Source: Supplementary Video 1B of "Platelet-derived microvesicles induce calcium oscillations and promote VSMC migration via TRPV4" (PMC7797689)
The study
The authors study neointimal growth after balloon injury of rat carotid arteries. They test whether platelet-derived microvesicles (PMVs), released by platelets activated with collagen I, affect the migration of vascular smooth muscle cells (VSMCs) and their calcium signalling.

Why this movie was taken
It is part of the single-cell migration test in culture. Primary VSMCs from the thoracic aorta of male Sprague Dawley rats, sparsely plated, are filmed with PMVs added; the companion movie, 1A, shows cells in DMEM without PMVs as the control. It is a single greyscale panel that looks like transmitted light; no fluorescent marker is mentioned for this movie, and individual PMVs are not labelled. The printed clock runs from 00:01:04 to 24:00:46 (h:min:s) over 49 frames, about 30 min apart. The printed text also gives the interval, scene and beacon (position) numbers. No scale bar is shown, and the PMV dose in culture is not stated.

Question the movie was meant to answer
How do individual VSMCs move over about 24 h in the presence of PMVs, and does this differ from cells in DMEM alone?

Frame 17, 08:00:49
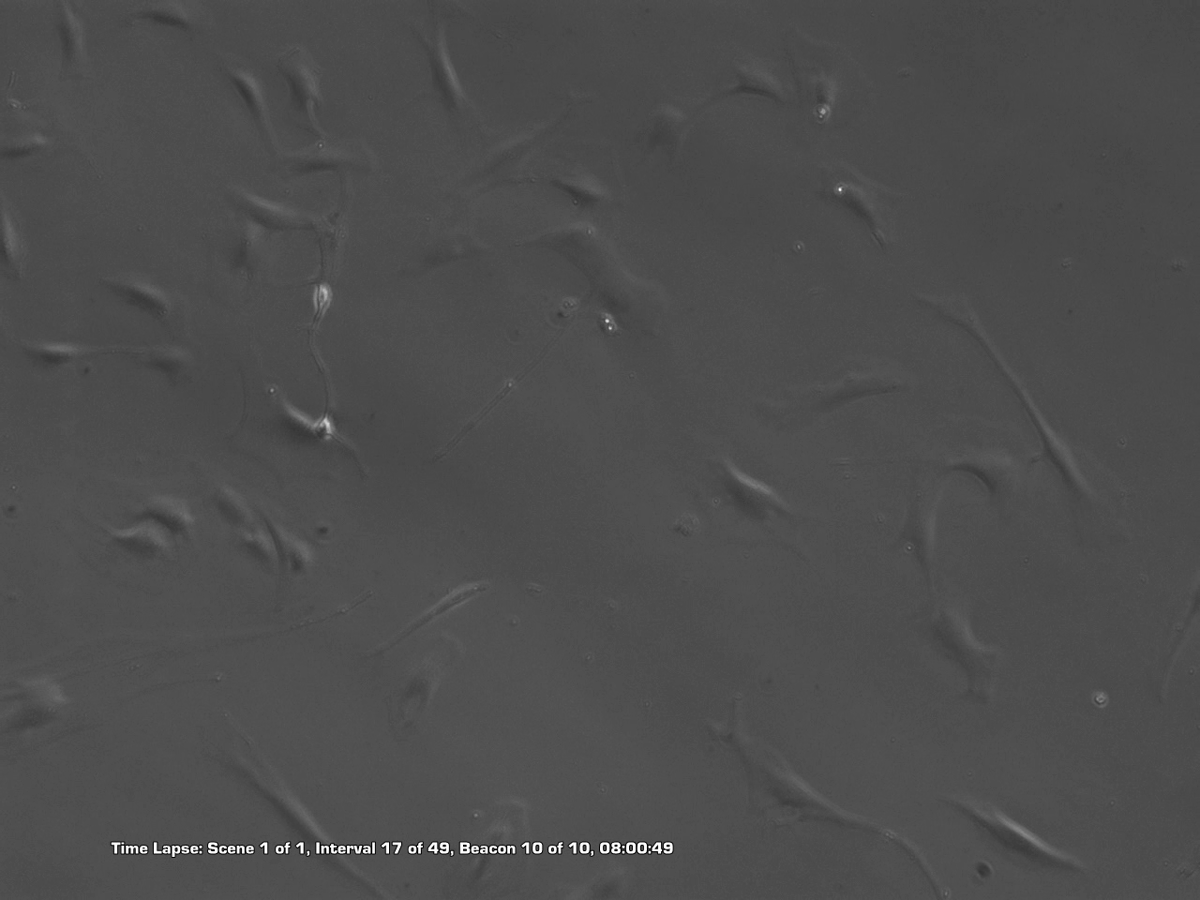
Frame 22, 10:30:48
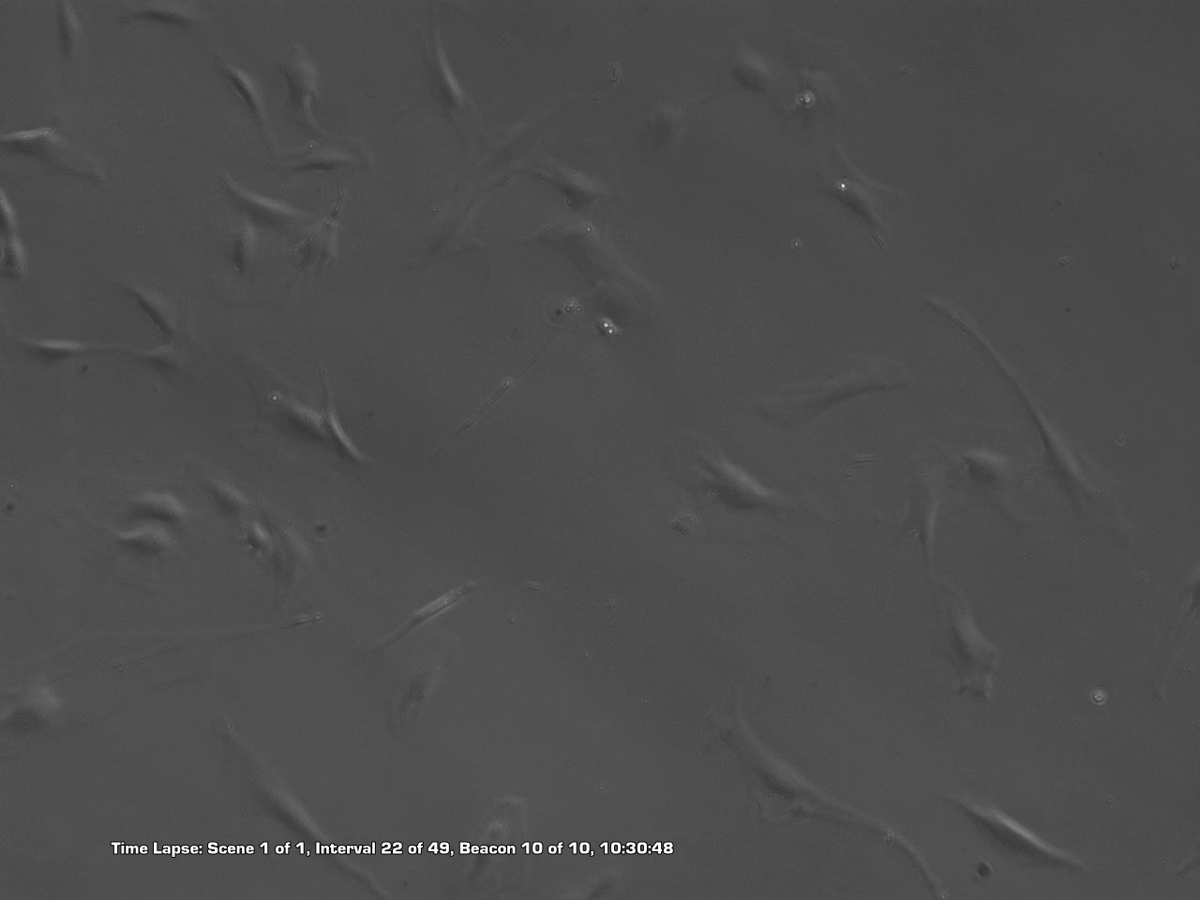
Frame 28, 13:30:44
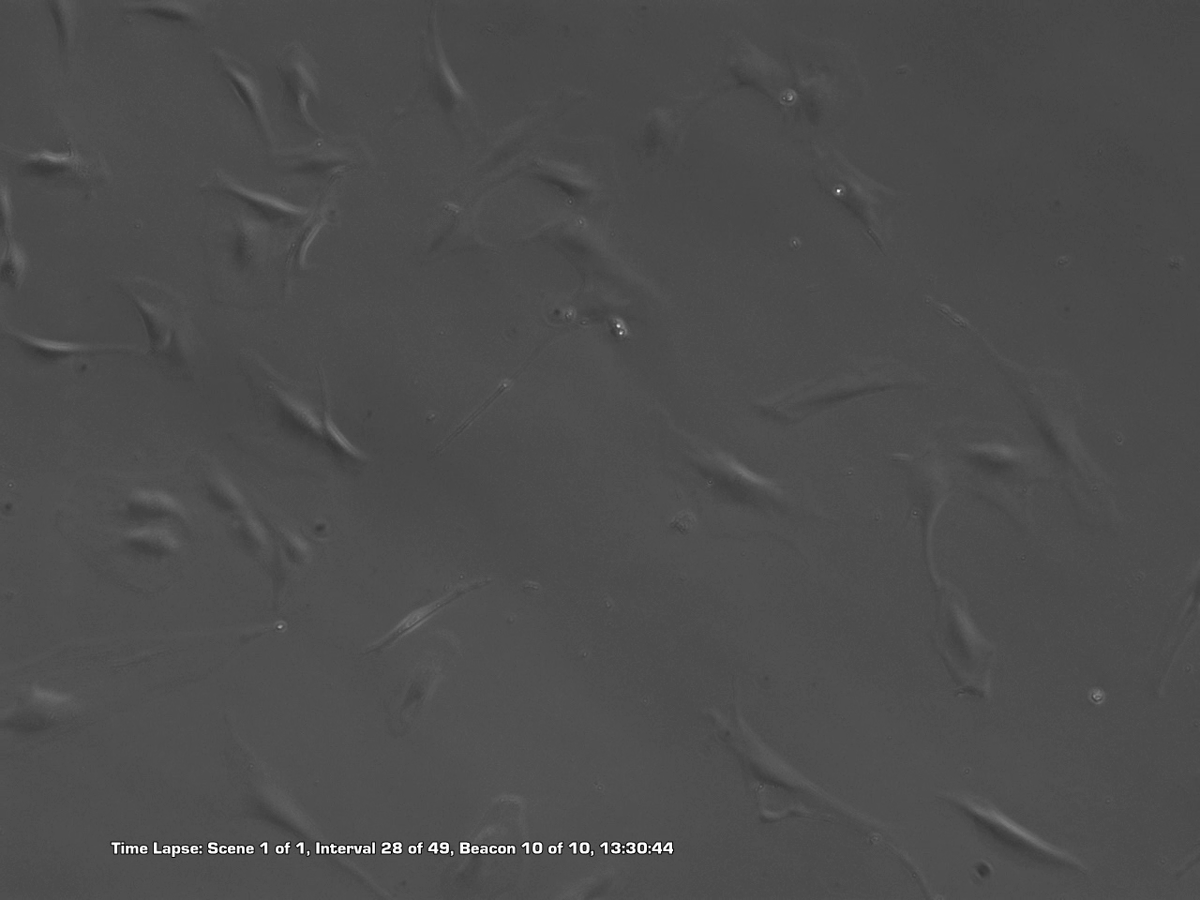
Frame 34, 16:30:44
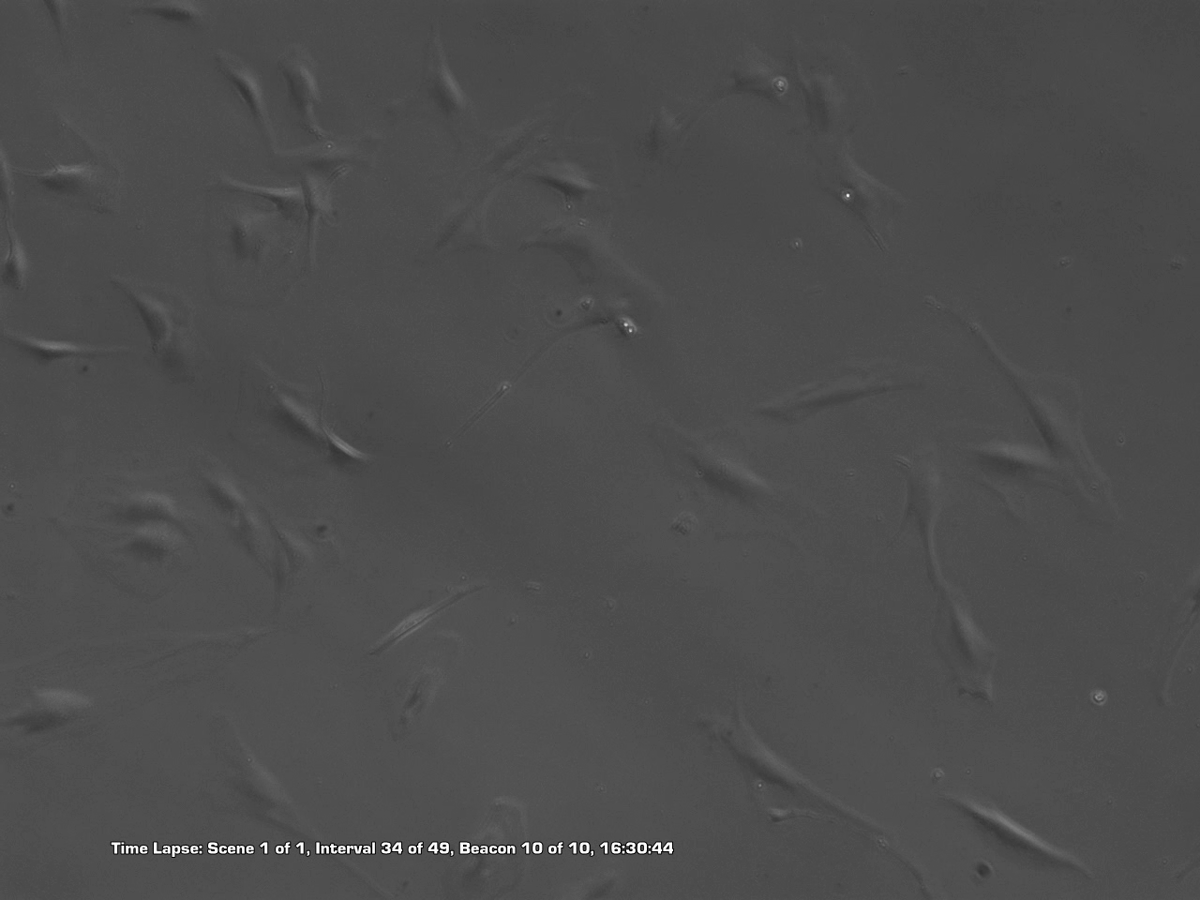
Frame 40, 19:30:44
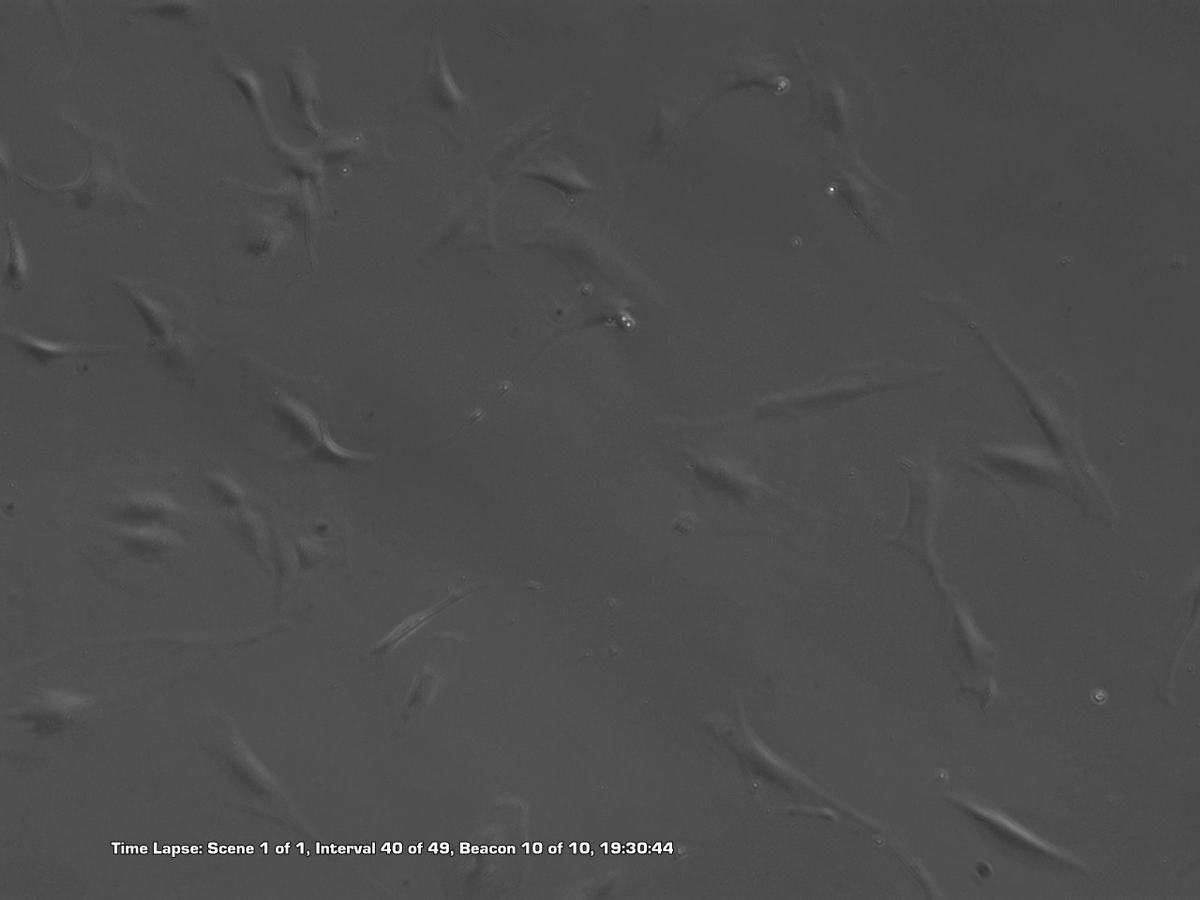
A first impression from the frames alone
Repeated collapse and respreading without visible division in the most migratory cell. Seen: a long spindle rounds to a sphere (frames 17-18) and respreads as a fan. If followed correctly, it knots again at frames 45-46 and respreads by frame 49, with no furrow in either episode. Inference: near-complete adhesion release may be a travel mode that frees a stuck rear, a contact response, or a failed mitosis leaving a binucleate or tetraploid cell. The last option is not in the notes and would be biologically distinct.

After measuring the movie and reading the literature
A crawling muscle cell balls up, then respreads
One crawling artery muscle cell balls up for under 90 minutes while still tethered and flattens again undivided, and probably does so once more 14 hours later; this looks like ordinary pulling against stuck ends during crawling, though nuclei cannot be seen to rule out a failed division.

Three things cannot be tested here: nuclear number, the force behind the collapse, and dependence on PMVs. One test went against the tidy story: in 0 of 3 bright tethered events in this movie does full tether loss precede flattening, so tail release is not shown to trigger respreading.

What is seen is real. Over frames 10-18 a long spindle slides its body up its own pre-existing process. It contracts from a 38x7 px ridge to a 21x19 px near-sphere in frames 17-18, more than tripling in brightness, and is flat by frame 19. No furrow or second body appears. It was never fully detached: a strand runs up into the cluster and a tail runs down to a neighbour. The tail narrows in frame 19 and is parted in frame 20.

The second episode, about 14 h later, is an angular, tethered knot (frames 44-48). It begins to flatten while its tail is attached; by eye, the tail is gone in frame 49. I think it is the same cell (about 85%), but it overlaps others in frames 23-34 and automated tracking failed there. It also moved farthest: about 203 px net, against at most 62 px for 16 other patches that tracked reliably.

A failed division is unlikely. Two true mitotic cells measured 35x33 and 30x23 px at the same cutoff. The collapse lasts under 90 min and keeps thick tethers. Without nuclei, a tetraploid outcome is disfavoured, not excluded.

The simplest account is crawling with sticky ends: contraction builds on tethers, the cell respreads, and the tail is lost at about the same time or later. Two other tethered cells in this field also knot and flatten. The lower neighbour relaxes in the same interval as the first collapse, which leaves a two-cell tug possible, in 1 of 2 episodes.

In the control movie I found no comparable non-dividing sphere. One spindle compacts more weakly, after its tail is lost, which is the opposite order. One field per condition supports no PMV effect.

The paper plots only cumulative distance (Fig S2B), and neither the text searched, Fig 1 nor Fig S5 shows this behaviour. The nearest paper opened describes rear-failure jumps and compares them with Chen's fibroblasts on glass; non-mitotic rounding by myosin and smooth muscle rounding are also in print. What is left is a modest new case in crawling rat VSMCs. Nuclear labels at one frame per minute, with Rho-kinase inhibition, would settle it.

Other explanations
1. Failed mitosis giving a binucleate or tetraploid cell (about 7%). For: rounds and respreads undivided. Against: near-round for under 90 min; sphere 21x19 px against 35x33 px (this movie) and 30x23 px (control) for two true mitotic cells at the same cutoff (areas 293, 698, 446 px); thick tethers persist; it probably happens twice in 14 h. Only two mitotic cells were measured, cell size varies and nuclei are invisible, so it is not excluded.
2. Hidden division between frames (about 3%). The migrant respreads as one fan and no extra body appears; overlap in the cluster leaves a small doubt.
3. The two collapses belong to different cells (about 15%; compatible with the best explanation). Overlap in frames 23-34 is the weak link.
4. Contact response to the cluster, or pulling between two tethered cells (about 15%). For: both episodes occur at contacts; the lower neighbour relaxes in the same interval in 1 of 2 episodes. Against: one coincidence, the neighbour's knot began 2 h earlier, and both cells are flat in frame 19 with most of the strand still visible.
5. Toxicity or death (under 2%). It respreads and keeps moving.
6. Focus or stage artefact (under 2%). Neighbours stay unchanged in the same frames.

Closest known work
NEAREST, PMC6414652 (opened): cells stay put while pulling, rear adhesions fail, then the body jumps forward; it compares this with Chen's retraction-induced migration of chick fibroblasts on rigid glass, attributed to cytoskeletal tension and recoil. Same: tension, tail failure, body translocation. Differs: NIH3T3 and other cells in fibre matrices, and rear failure comes first; here compaction and flattening precede or accompany tail loss.
PMC10165398 (opened): interphase HeLa cells round by ROCK and myosin after partial adhesion loss, leave retraction fibres and can respread; raised contractility alone can round cells. Same: non-mitotic rounding. Differs: enzymatic trigger, different cell.
PMC5088226 (opened): freshly isolated smooth muscle cells round up over hours to days, then spread and migrate. Same: smooth muscle rounding without division. Differs: slow, once-only culture transition.
PMC10881163 (abstract, a check, not opened): fibroblasts migrate discontinuously with abrupt retractions of a narrow trailing edge. PMC6863396 (abstract, a check, not opened): RhoA-ROCK rear retraction under low membrane tension.
LEFT AS NEW: only that a cultured, crawling rat VSMC makes a brief tethered sphere or knot, probably twice in a day.

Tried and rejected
Tail release as trigger of respreading: against, 0 of 3 bright tethered events show release first, and the control spindle runs in the reverse order. Failed mitosis: disfavoured by size, duration and tethers against two real divisions, not excluded. Hidden daughter: none found. Automated identity tracking failed before frame 34. Automated tail trace in episode 2 uninformative. Left-edge bright cell in frames 19-20 is a division, not a collapse. PMV-specific claim rejected: one field per condition; control detector hits were not all resolved by eye but those inspected were debris, a division or contracted spindles. Duplicate-frame and brightness checks negative.

